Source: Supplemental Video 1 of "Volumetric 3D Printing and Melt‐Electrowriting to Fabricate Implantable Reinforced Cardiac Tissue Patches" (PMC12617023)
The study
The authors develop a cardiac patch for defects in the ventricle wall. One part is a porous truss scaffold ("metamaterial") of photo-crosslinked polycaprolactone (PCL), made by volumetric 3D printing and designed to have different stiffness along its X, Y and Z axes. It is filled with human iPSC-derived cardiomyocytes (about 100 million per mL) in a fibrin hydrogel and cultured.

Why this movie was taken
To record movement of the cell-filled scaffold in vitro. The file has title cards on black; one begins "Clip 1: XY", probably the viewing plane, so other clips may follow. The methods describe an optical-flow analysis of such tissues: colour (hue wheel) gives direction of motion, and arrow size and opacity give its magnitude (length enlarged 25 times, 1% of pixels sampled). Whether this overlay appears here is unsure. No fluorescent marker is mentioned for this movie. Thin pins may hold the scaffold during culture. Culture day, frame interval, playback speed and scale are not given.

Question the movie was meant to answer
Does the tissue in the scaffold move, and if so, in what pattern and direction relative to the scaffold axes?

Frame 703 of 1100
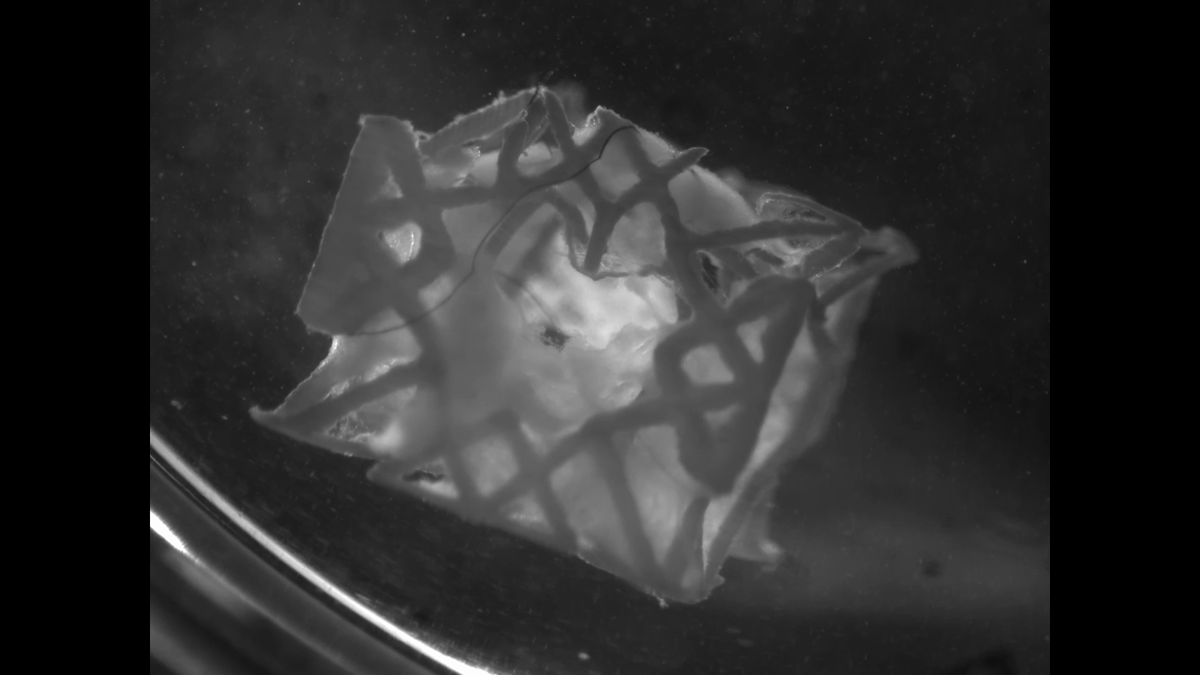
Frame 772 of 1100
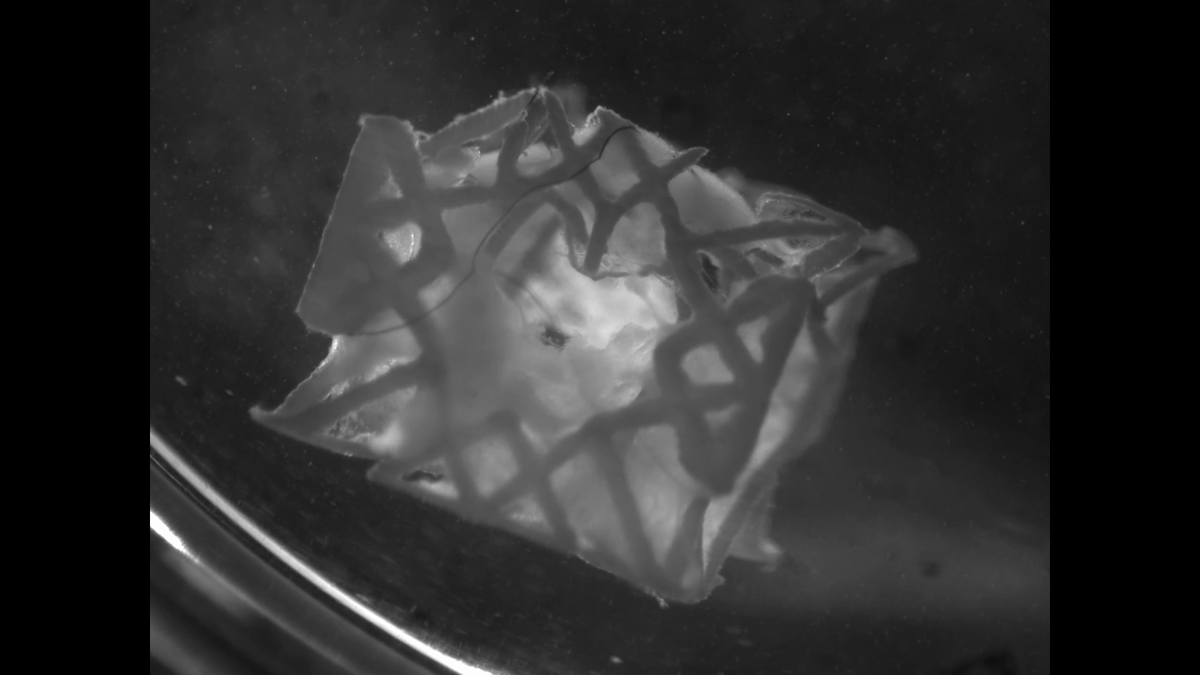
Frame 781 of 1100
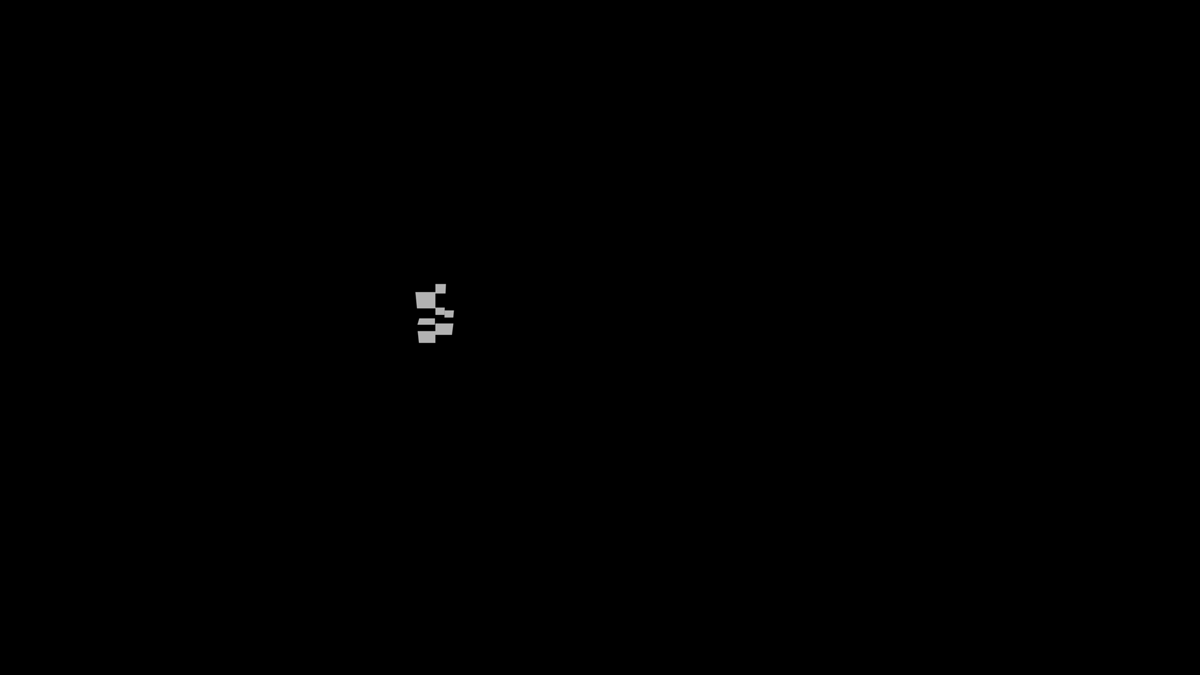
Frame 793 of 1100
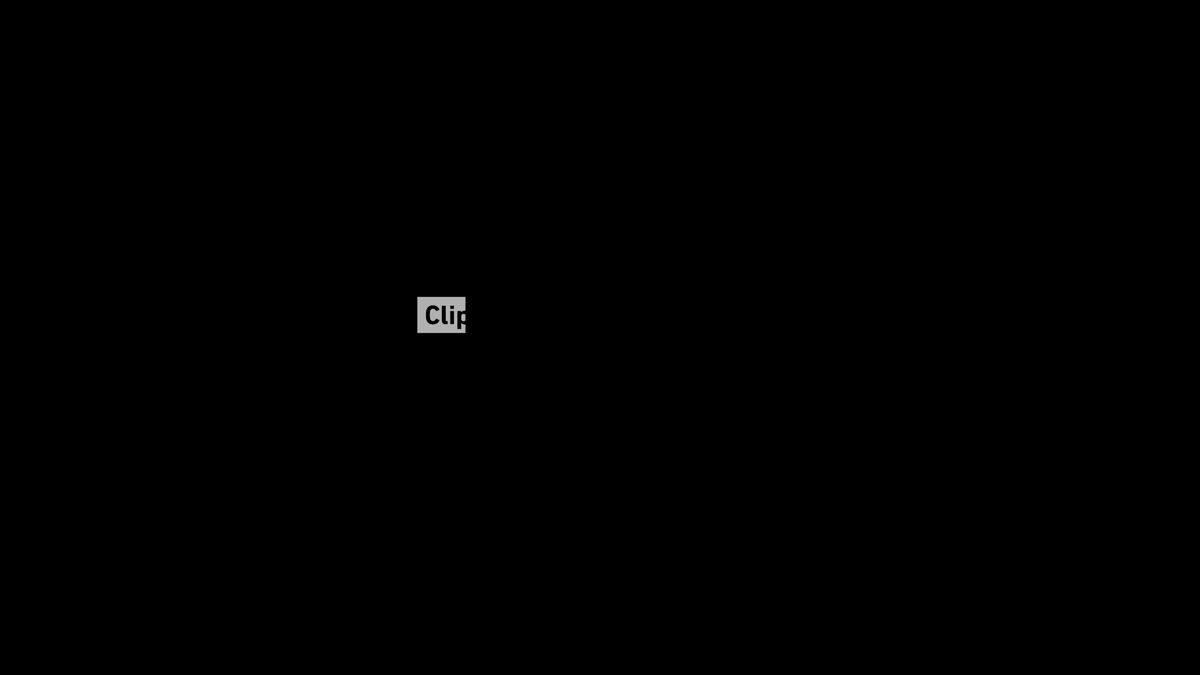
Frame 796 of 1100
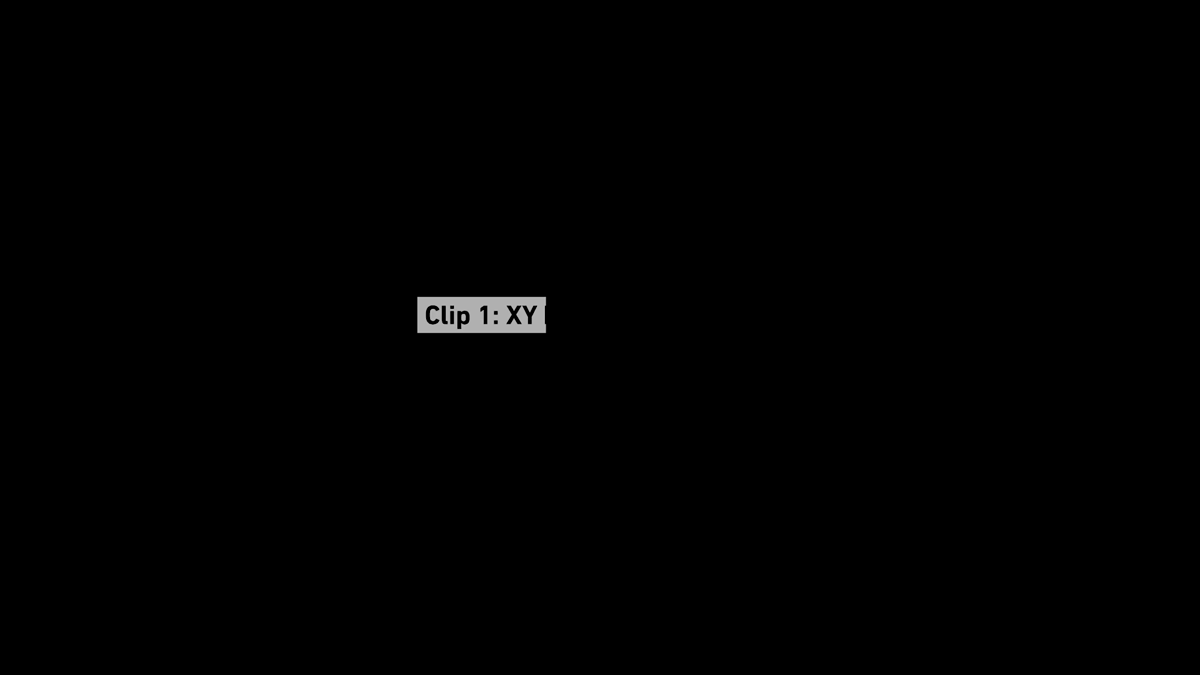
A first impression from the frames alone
Each beat turns the construct on XY: wall pivot or contraction-to-twist coupling in the truss?. The earlier measurements, which the contact sheets here do not show, give nine contractions in which the construct turns by about a third of a degree and returns, with little net shortening. The summary reads this as a pivot at the dish wall. A second possibility is that the truss turns muscle shortening into rotation: other work shows that lattices without mirror symmetry can twist when compressed. Uneven muscle on two sides of a free body would be a third cause. If the twist is internal, a patch would load its sutures with torsion as well as shortening. The wall pivot remains the simpler reading.

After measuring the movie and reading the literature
Loose heart patch turns slightly each beat
In one of three views of a lab-grown heart tissue in a plastic lattice, the tissue turned by about a third of a degree in all nine full beats and came back; uneven muscle pull on a loose, misshapen body is the likeliest cause, but the cause was not tested.

The cause cannot be settled here: the deciding tests (same face away from the wall, flipped, empty scaffold under load) are not in the files. What is seen is a turn. In the XY clip about 300 tracked patches rotate by 0.370 ± 0.018 degrees in nine of nine full beats and return. The dish wall stays within 0.07 px. Shortening is slight, about 0.2% along one axis.

The geometry differs from the first description. The corner opposite the wall moves most, but the two corners at the wall shift by about 1.45 and 1.85 px, more than the body median of 1.2 px. The centre of rotation lies inside the body. A fixed hinge at the wall is not supported; sliding contact remains possible.

Chirality by design is very unlikely. The scaffold comes from a library built by reflection in three orthogonal planes, and the drawn design is mirror-symmetric in three of three views. Printing faults could break that symmetry.

Timing does not decide between swing and twist. In seven of nine beats the area shrinks before the body turns, and in five of nine it has recovered while the body is still turned by over 0.3 degrees. Yet the difference between the two in-plane strains follows the turn closely (r = -0.97), and in eight of nine beats is still above half its peak late on. I had read the first fact as proof of rigid motion; the second goes against that. The sides also turn unequally, 0.20 to 0.48 degrees, and one deep piece moves against the rigid prediction. On the other hand, eight trackable deep points turn the same way as the front (0.30 against 0.36 degrees), so no counter-turning back was found.

Other faces turn less overall: 0.09 degrees on YZ, 0.03 on XZ. But the halves of YZ turn by -0.34 and +0.16 degrees with no wall in view, so local turning does not need a wall. Each face was filmed once.

Best reading, about 65% and inferred: uneven contraction of an imperfect construct lying loose in its dish (Figure S6; release from pins) turns the visible body, with reaction from dish contact. Accidental internal torsion gets about 15%. The passages and figures read do not report turning. The same group has shown designed twisting tissue. What remains is a small turn in one construct on one face, with a practical caution: optical-flow arrows from loose tissue mix whole-body motion with contraction.

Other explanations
1. Fixed pivot at the dish wall, about 10% as stated. FOR: corners touch the wall; the far corner moves most. AGAINST: both wall corners move 1.4-1.9 px and the centre of rotation is inside the body. Rotation about the dish centre also fails: a rough hand fit puts it about 980 px from the measured pole. Sliding wall contact remains possible.

2. Lattice chirality by design, about 2%. AGAINST: trusses of this library are made by reflection in three orthogonal planes, with nine orthotropic constants (the 965,736-structure count matches the source supplement). The drawn design is mirror-symmetric in 3 of 3 views. Such a cell has no linear compression-twist coupling (established knowledge).

3. Accidental internal torsion from print faults or layered muscle, about 15%. FOR: in-step shape change, unequal side turns, opposed deep piece, printing faults. AGAINST: no counter-turning back was found among trackable deep points (8 points, two flaps only, the third flap untrackable). Video 2 under -20% compression gives -0.8 to -1.0 deg in 5 of 5 compressions, about 0.05 deg per 1% strain against about 1.8 here, but its residual is 6.7 px and plane and axis differ, so it is weak.

4. Tilt out of the plane, about 7% as the main cause: tilt foreshortens one axis and could give the shape change in step with the turn. Not testable in one view.

5. Camera or codec artefact, <1%.

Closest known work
PMC11653608 (passages opened), nearest: same group, bilayer human iPSC-cardiomyocyte tissues with layers crossed at 90 degrees twist with each contraction, shown by optical flow. Same: beat-linked turning of engineered heart tissue. Differs: designed cell alignment, no truss. 
PMC10663604 (opened): the truss library, three mirror planes; no cells.
PMC12156410 (opened): 3D chiral lattices turn compression into twist; no muscle.
PMC12617023 (source, opened).
What is left as new: only a measured small turn, 0.37 deg in 9 of 9 beats of one construct on one face, in a nominally mirror-symmetric scaffold. Searches for loose-tissue rotation and chiral cardiac scaffolds gave no direct match.

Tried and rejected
My own first argument, that turning outlasts contraction and so must be rigid, was rejected: it holds for area change only (late 5 of 9) and fails for the x-minus-y strain (r = -0.97). The earlier count of '6 of 9' was wrong and is replaced. Fixed wall pivot: rejected. Turning about the dish centre: rejected with hand-picked rim points; the automatic fit failed. First affine pass used a mid-beat reference frame, redone from a rest frame. Lower-right deep flap: untrackable, dropped. Video 2 is not an empty-scaffold control: it holds cells and is loaded along Y.

